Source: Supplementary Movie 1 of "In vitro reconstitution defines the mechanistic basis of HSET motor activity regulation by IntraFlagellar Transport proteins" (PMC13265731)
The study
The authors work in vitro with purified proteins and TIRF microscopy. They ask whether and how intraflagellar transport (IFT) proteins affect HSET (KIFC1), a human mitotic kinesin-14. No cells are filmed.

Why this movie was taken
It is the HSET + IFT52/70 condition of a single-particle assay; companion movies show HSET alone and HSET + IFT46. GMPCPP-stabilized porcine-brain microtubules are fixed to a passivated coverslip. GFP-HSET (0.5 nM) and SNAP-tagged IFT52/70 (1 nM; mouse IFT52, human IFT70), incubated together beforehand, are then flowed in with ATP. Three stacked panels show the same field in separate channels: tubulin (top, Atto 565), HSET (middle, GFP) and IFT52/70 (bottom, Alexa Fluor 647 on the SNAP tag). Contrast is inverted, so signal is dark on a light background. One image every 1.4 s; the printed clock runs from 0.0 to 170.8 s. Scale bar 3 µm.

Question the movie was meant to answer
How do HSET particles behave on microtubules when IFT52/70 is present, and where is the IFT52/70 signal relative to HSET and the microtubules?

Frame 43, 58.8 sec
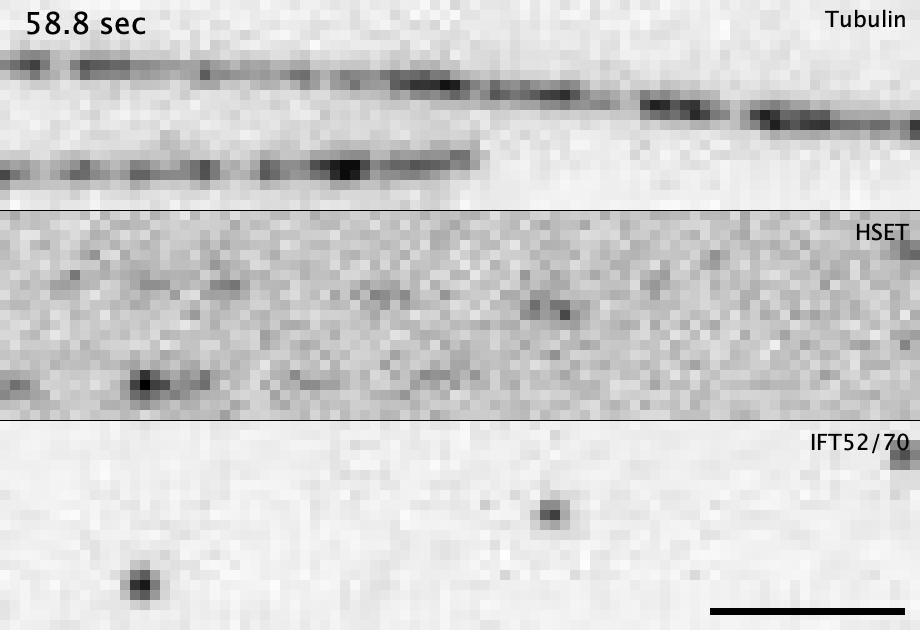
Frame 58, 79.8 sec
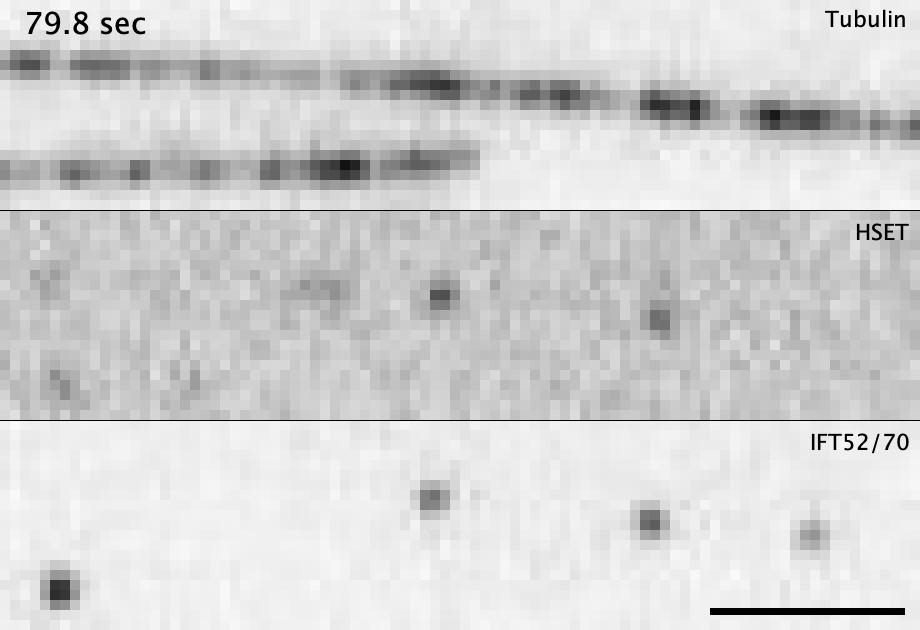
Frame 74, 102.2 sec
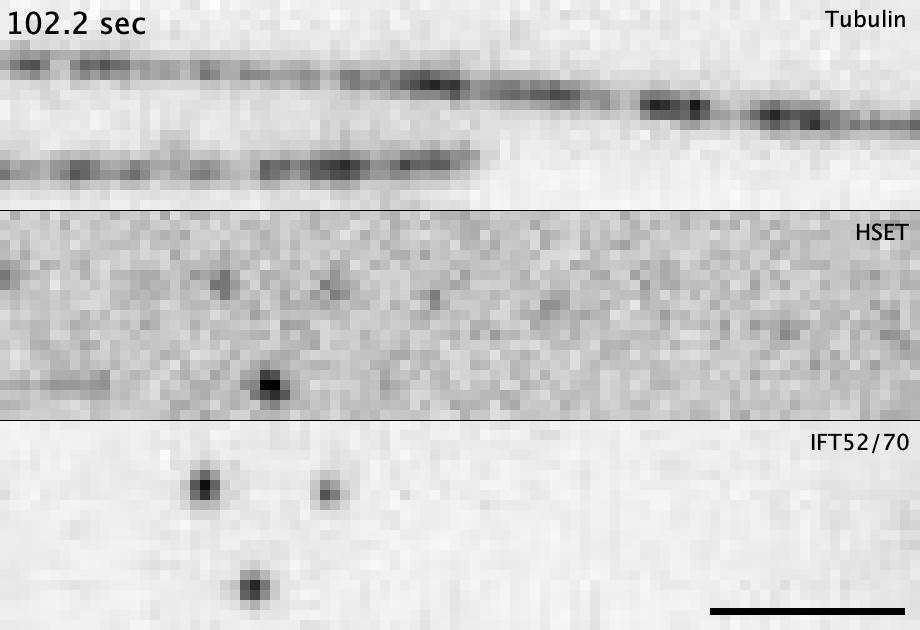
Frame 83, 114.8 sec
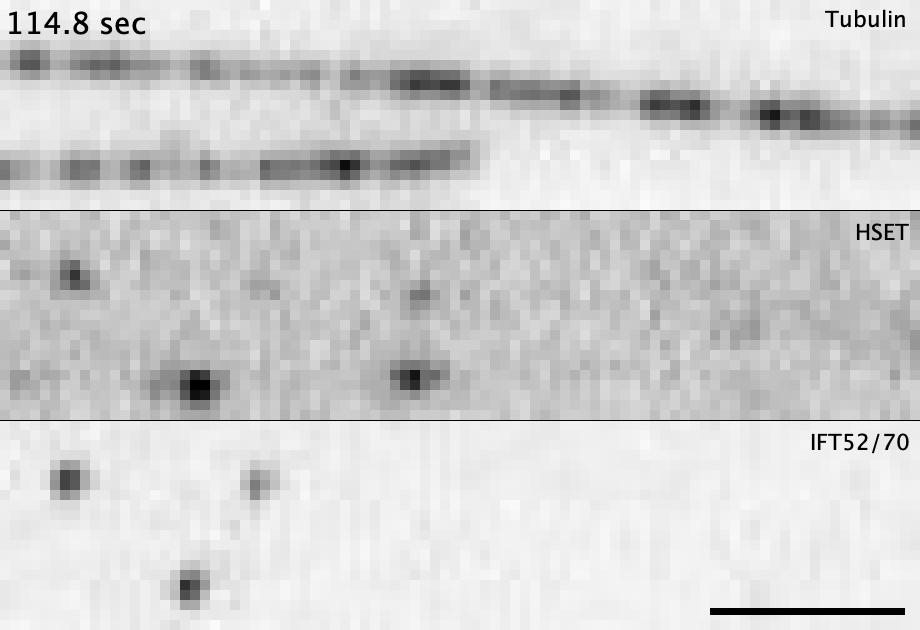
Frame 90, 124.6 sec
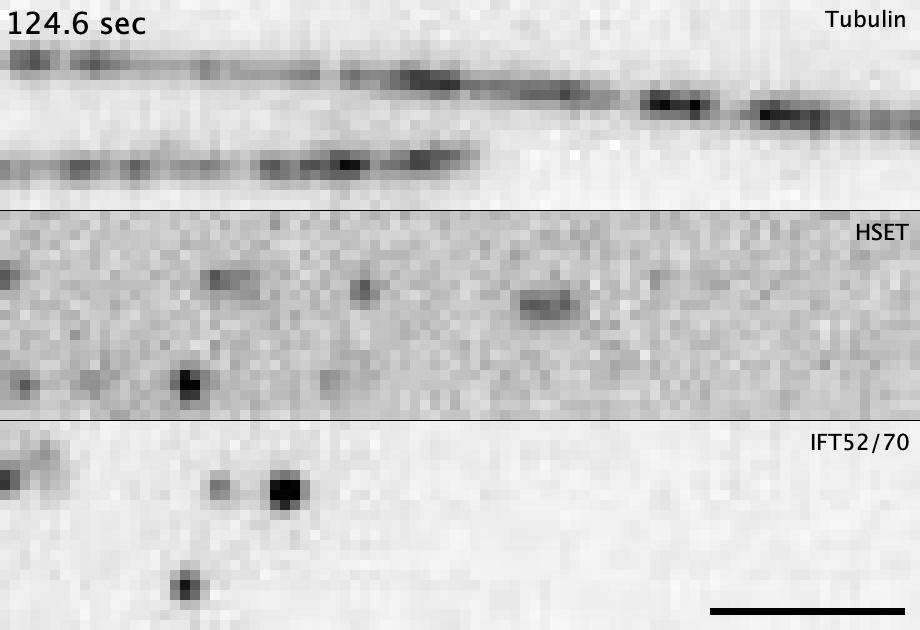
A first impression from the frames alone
A complex with weak HSET runs for about 100 s at nearly constant speed, while brighter HSET-only particles make no run. Seen: this pair covers about 7.9 µm. Its mean speed, read from the sheets in roughly 20 s windows, stays near 0.07–0.09 µm/s, although its IFT52/70 dims and its HSET is often no brighter than the diffusing patches. Brighter HSET particles without detectable IFT52/70 (37.8, 114.8 and 128.8 s) linger or vanish without running. Known: single HSET dimers mostly diffuse on one microtubule and clusters can be processive. Inference: IFT52/70 may make a small number of HSET motors processive, by activating or pairing them or by adding a tether, rather than acting only through large clusters. Caveats: the bright HSET-only particles were short-lived, HSET brightness was not calibrated, and some GFP may be dark.

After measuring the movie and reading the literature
Weak motor–IFT pair runs steadily for 100 seconds
One faint pair of the motor HSET and its partner IFT52/70 really travels about 8 µm in 102 s at nearly constant speed, but its motors cannot be counted here, and the paper plots this very run and already reports that single motors bound to IFT52/70 can run.

What this movie cannot do comes first: it cannot count motors. Its display values carry no calibration, and it holds no HSET-only particle matched for brightness and dwell. So neither "few motors" nor "HSET-only particles would not run" can be tested here.

HSET, a human kinesin-14, mostly diffuses on a single microtubule when alone. One faint HSET–IFT52/70 pair instead crosses most of the field. It is real: IFT52/70 is tracked in all 74 frames from 40 to 113, over 7.9 µm in 102 s at 0.076 µm/s, with 5 of 73 steps clearly backward. Its speed in windows of about 20 s varies no more than constant drift plus noise. Drift and splicing are excluded. Its HSET is the weakest of six tracked complexes.

The contrast with brighter HSET-only particles fails as evidence. The named spots are bright in one frame only, so 0 of 4 could have shown a run. The long HSET-only particle in the HSET-alone movie is better, but single. It has two leftward stretches, one at this pair's speed, and one rightward; overall it fits free diffusion. IFT52/70 does not guarantee movement either: of 10 tracks lasting five frames or more, 4 run steadily, 2 move and pause, and 4 do not run.

The likeliest reading is a complex of one to three HSET dimers made processive with IFT52/70, at about 70% for this one run. The pair is about 2.5 times as bright as a static HSET-only spot of unknown copy number, which leans towards more than one unit. Dark GFP could hide more. Pairing, activation and tethering are all untested.

The paper already contains this. Fig. 1d shows this run in both channels. Fig. 2g counts dimers in running particles: 59% with IFT52/70 hold more than two, but many hold one or two. The Discussion says numerous single dimers bound to IFT52/70 ran and does not exclude mechanisms other than oligomerization. Rebuttal Figure 1 shows HSET and IFT52/70 intensities rising together. HSET alone also runs, at about a fifth of the rate, 39.5% of those runs by single dimers. Norris and colleagues had shown small HSET teams becoming processive through tubulin or quantum dots.

What remains is the steadiness of one run, too little to pursue from this movie.

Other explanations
1. Two or three dimers acting as the known team: about 50%, part of the best explanation; the ratio of about 2.5 to a static spot leans this way.
2. Single dimer made processive by IFT52/70 through conformational change or tether: about 20%, part of the best explanation; raised by the authors, not separable here.
3. Larger complex with dark or bleached GFP: about 25%. Window means fall from 611 to 438 and return to 542, so no steady loss during the run, but earlier loss is not excluded.
4. Drift, splice or tracking artefact: under 2%.
5. Diffusion with chance drift: under 1% for this run; its smallest 24-frame displacement is 2.24 µm, against a median of 0.92 and minimum of 0 for the Movie 2 HSET-only particle.
Separate question, that HSET-only particles of equal brightness do not run: cannot be told. 0 of 4 named flashes is testable, the Movie 2 particle is n=1 with directed-looking stretches and its own display scaling, and the paper records HSET-alone runs at 0.010 per µm per min, 39.5% of them single dimers.

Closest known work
PMC13265731 (source paper, opened): same run, same inference, calibrated counts for 566 running particles.
PMC6037785 (Norris 2018, opened at passages): single HSET dimers diffuse; HSET–tubulin clusters about 3–4 times brighter run at 8.9 µm/min, and quantum dots with 2–3 motors run about 4 µm. Same: small HSET teams become processive through a partner. Differs: partner is tubulin or a bead, and this pair is slower (4.6 µm/min).
PMC7271317 (search result only, not opened): HSET–IFT interaction in centrosome clustering.
PMC5992172 (search result only, not opened): Ncd tail slippage between microtubules.
Left as new: only the measured steadiness of this one run.

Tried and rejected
Speed rising with HSET brightness: rank correlation 0.8, n=4, p=0.2, and the brightest lower complex pauses; not claimed. A single IFT52/70 bleaching step: a line fits as well. Static HSET spot as a one-dimer calibration: copy number unknown and signal weak, so used only as a ratio. Bright HSET-only flashes as a control: rejected, one-frame dwell. My first statement that the Movie 2 particle makes no directed movement: narrowed after a check. The linker of a check joined the 67–86 run to the particle then at the field edge, so its fitted speed for that track is not used. Checks ended in script errors; what was lost was redone or left out.

